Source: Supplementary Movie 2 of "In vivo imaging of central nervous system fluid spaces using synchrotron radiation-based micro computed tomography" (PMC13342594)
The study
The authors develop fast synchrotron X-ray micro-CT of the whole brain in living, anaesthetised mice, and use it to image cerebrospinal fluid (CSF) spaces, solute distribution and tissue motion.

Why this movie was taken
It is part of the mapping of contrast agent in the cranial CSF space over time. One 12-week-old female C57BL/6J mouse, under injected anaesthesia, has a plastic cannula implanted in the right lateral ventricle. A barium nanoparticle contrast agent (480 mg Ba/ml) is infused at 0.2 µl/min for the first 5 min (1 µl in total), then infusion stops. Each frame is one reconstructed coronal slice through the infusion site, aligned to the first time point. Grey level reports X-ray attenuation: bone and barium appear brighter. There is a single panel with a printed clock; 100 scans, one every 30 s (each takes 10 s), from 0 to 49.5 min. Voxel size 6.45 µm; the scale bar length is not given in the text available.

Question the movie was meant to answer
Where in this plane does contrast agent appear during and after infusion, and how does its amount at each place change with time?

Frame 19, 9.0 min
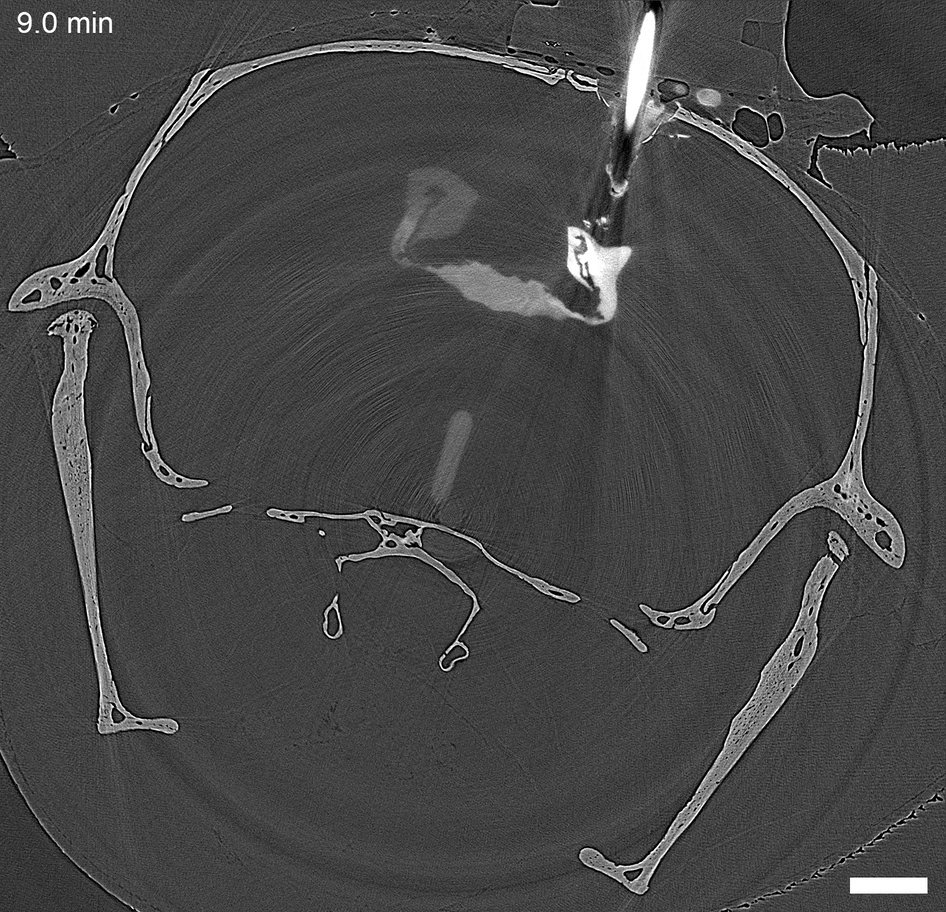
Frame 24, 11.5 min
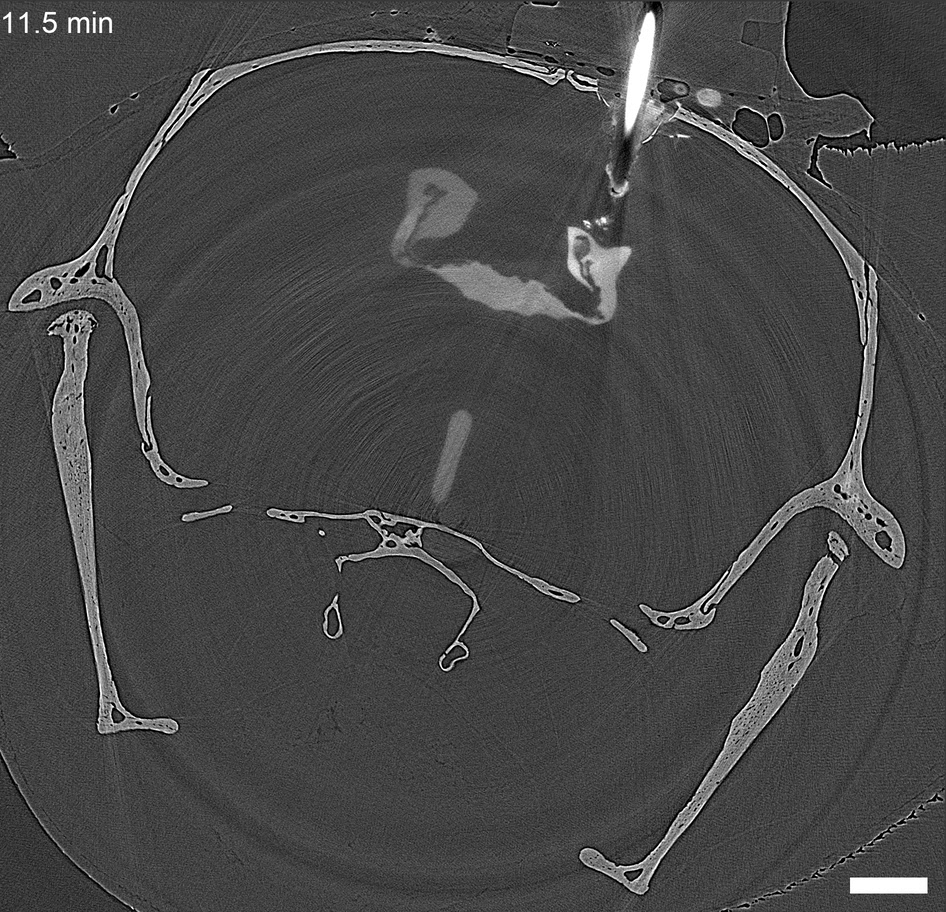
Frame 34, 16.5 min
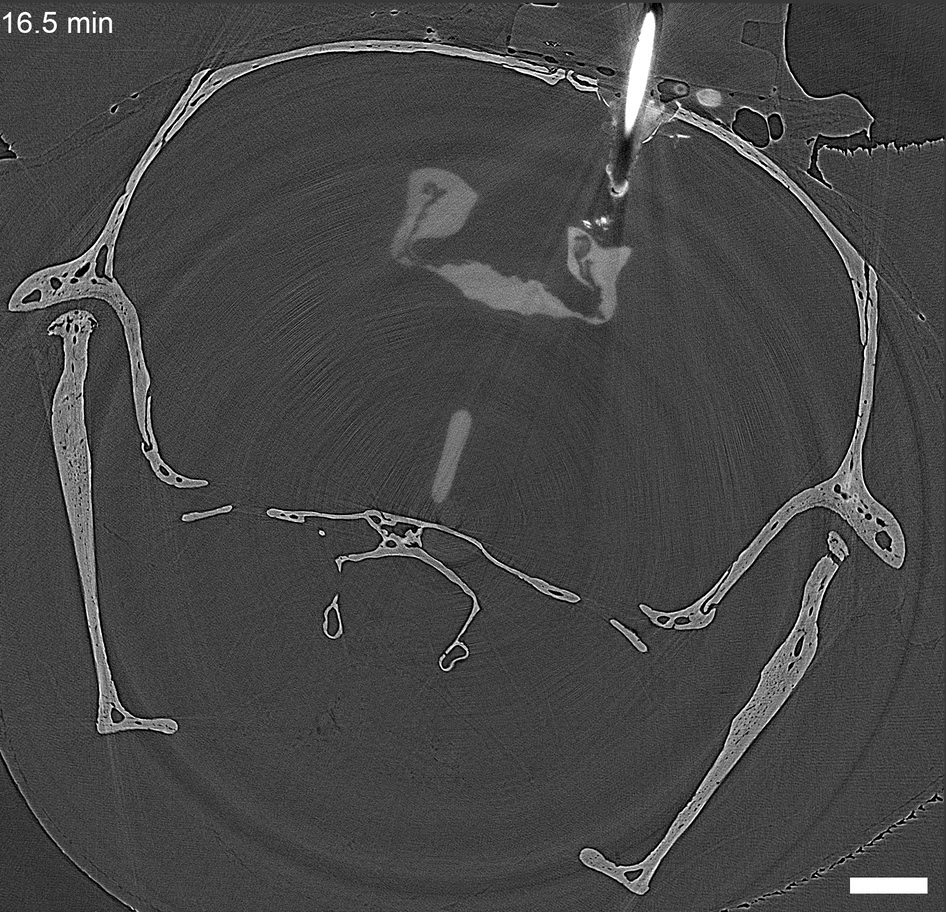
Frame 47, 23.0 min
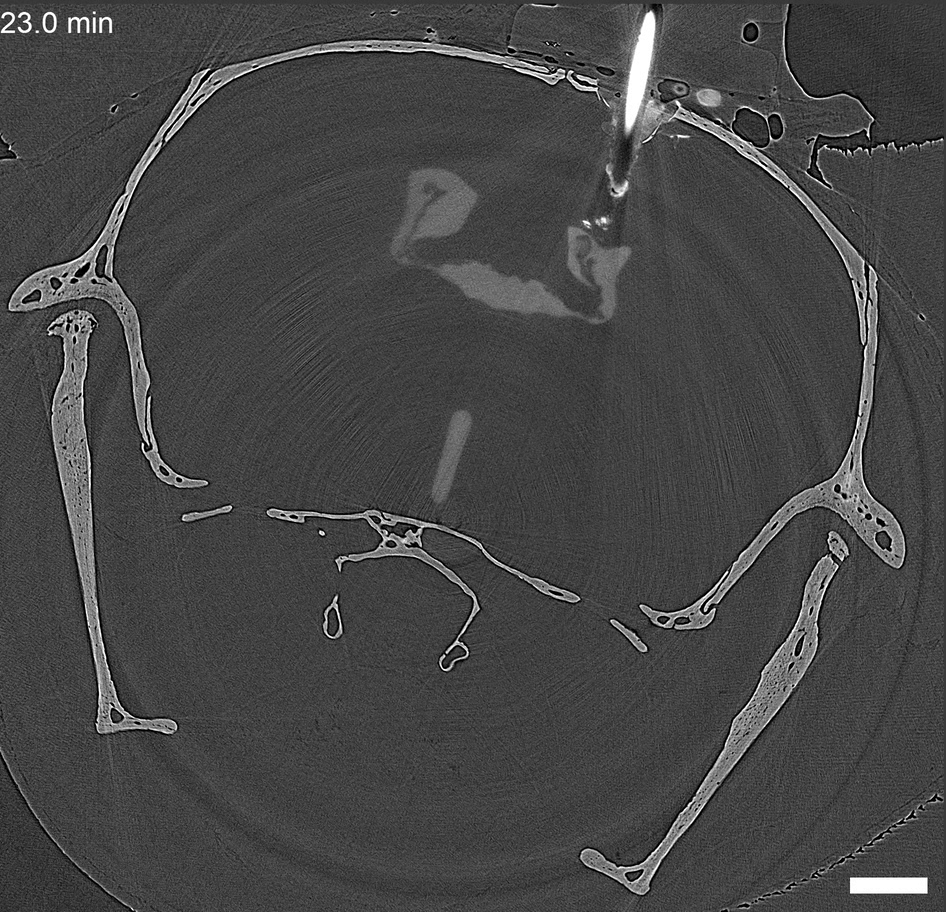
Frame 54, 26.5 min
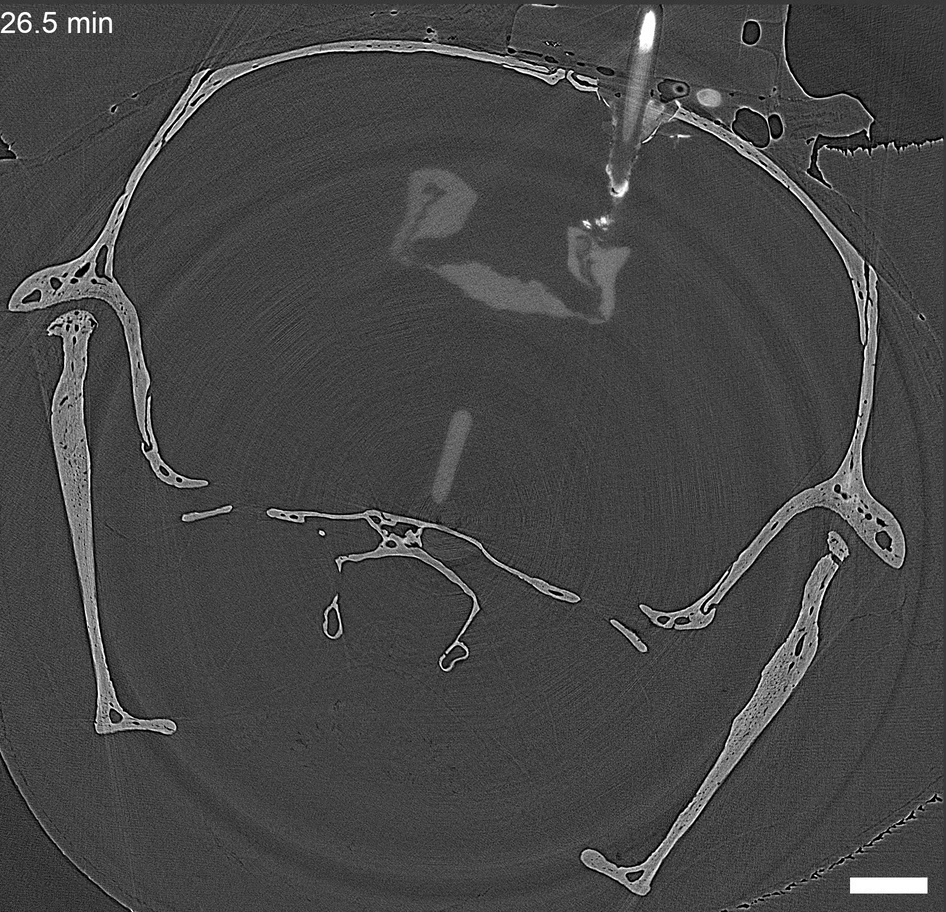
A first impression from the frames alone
Ventricles narrow for about 40 min after delivery ends, with brain swelling as an alternative to CSF drainage. Frames: the ventral third ventricle slims by over a quarter (earlier measurement) while its height and sharp borders persist, and the injected limb thins. Dilution alone should not move a sharp border inward. Inference: release of infused volume and reflux up the cannula could do this. So could brain swelling, from anaesthesia, radiation load, poor ventilation or implantation injury. Narrowing that goes on so long after a 1 µl infusion deserves a cause, because it changes how tracer loss is read as clearance.

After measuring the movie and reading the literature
Brain ventricles keep narrowing long after tracer infusion
In 2 of 2 anaesthetised mice that could be tested, at least one fluid-filled brain ventricle became smaller in cross-section, by about a sixth to a quarter, after the main tracer infusion had ended, for reasons that the movies do not settle.

The ventral third ventricle in this mouse becomes narrower. With width, contrast and blur all free in the fit, it goes from about 255 µm at 9 min to 182 µm at 49.5 min, a loss of 28%. Because contrast rises and then falls, equal brightness can be compared: 19.7 px wide at 9 min against 17.0 at 28 min, and 20.2 at 6.5 min against about 14.6 at 46 min. Bone moves 0.4 px or less.

It is not general. The injected ventricle's ventral limb thins 27% by 28.5 min, then further until its fit fails. The midline body thins only 8-15%, then stops or partly recovers. The left ventricle could not be measured reliably in this movie. 'The ventricles narrow for 40 min' holds fully for one place and partly for a second.

The third ventricle moves in quickly at 9-13 min, is nearly still at 20-26 min, then narrows again, noisily. Early narrowing fits release of infused volume. The later cause is open.

Backflow is known: the authors report it and Movie 3 shows it. The column that leaves is small, about 0.1-0.3 µl by my estimate, and moves fastest when the third ventricle is nearly stable. Against my reading, the limb and midline body thin during just that interval, and the body stops when the column slows, so backflow may well drain the injected side.

The main support for another cause is one further mouse. In Movie 6 the non-infused left ventricle dips 2.6% after the main infusion should end, holds to about 31 min, then loses 17% in coronal and axial section and 7% in a cropped sagittal section by 48 min. It had a maintenance infusion meant to stop backflow, though its cannula is not shown. Its death was timed at 78 min, so it was presumably alive. Thus narrowing is seen in 2 of 2 testable mice; Movie 1 was viewed but not measured.

Swelling is possible but untested: brain volume, pressure, oxygenation and a cannula without infusion are all missing. More cerebral blood, less CSF supply and a failing animal fit as well; airway air appears at 28-33 min.

The paper reports backpressure and contraction around death; I found no report of narrowing in life. Fig. 4c plots attenuation only and Fig. 6c holds an undiscussed wall line. An unopened rat study on anaesthetics and brain compartment volumes (PMC7788828) may be close. The infused volume differs between the text and Supplementary Table 2.

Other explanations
1. Backflow up the cannula. For: stated by the authors; the column retreats 5.3 mm of tubing by about 46 min and moves fastest at about 20-27 min; the injected limb and the midline body thin over that same interval, and the body stops when the column slows. Against: the column is only about 0.1-0.3 µl (estimate from its width); V3 is nearly stable at 20-26 min and narrows later; CA019 narrows despite maintenance infusion, although intended prevention is not proof of no backflow. About 25% as main cause of the later narrowing in Mouse63, and likely a local contributor.
2. Slow relaxation of infused volume alone. Plateau then renewed narrowing argues against it in V3 and CA019; the steady limb decline fits it. About 15%.
3. Dying or deteriorating animal. For: the paper shows contraction around death; nasopharyngeal air at 28-33 min and more frame-to-frame change from about 26 min. Against: CA019's death was timed at 78 min, so it was presumably alive at 48 min (assuming one session). About 15%, overlapping with class 2.
4. Contrast fading, blur or threshold: excluded for V3 by equal-contrast comparison. In CA019 grey contrast falls to 34 min and then rises about 12% while the outline shrinks. Under 3%.
5. Slice shift or brain-versus-skull shift: bone fixed, both V3 walls move in, three planes in CA019. About 4% as sole cause.

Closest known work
Nearest opened: PMC13342594 (source): ventricles contract around death, in the same CA019 mouse. Left as new: narrowing after infusion and before recorded death, in CA019 and Mouse63.
PMC8855808 (opened, keyword passages): slow ventricular infusion with MRI in mice; warns of pressure from 5-10 µl injections; passages seen compare ventricle volume by age, not over time.
PMC12224956 (opened, keyword search, no matches on ventricle size): clearance after ventricular administration in mice.
Abstract openings only, not opened: PMC7788828 (two anaesthetics shift volumes of brain tissue compartments in rats, probably the closest mechanism, so novelty is not secure); PMC3493274 and PMC2801660 (high CSF osmolarity dilates rat ventricles, opposite direction); PMC11353943 and PMC8523388 (smaller ventricles after cardiac arrest or death in humans).

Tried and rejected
Pre-infusion V3 edges: nothing above noise. Left-ventricle width and area in Movie 2: unreliable. Limb width after about 42 min: fit fails. Simple thresholding of Movie 6 without closing over the plexus (-19% coronal, -15% sagittal, -17% axial): replaced by closed outlines, because the plexus touching the wall changes the area. Rising contrast in CA019 as a sign of low CSF inflow: not used, since flat fields were taken only at start and end and grey drift is possible. My earlier statement that backflow is ruled out by timing: withdrawn, because limb and body thin while the column moves fastest.

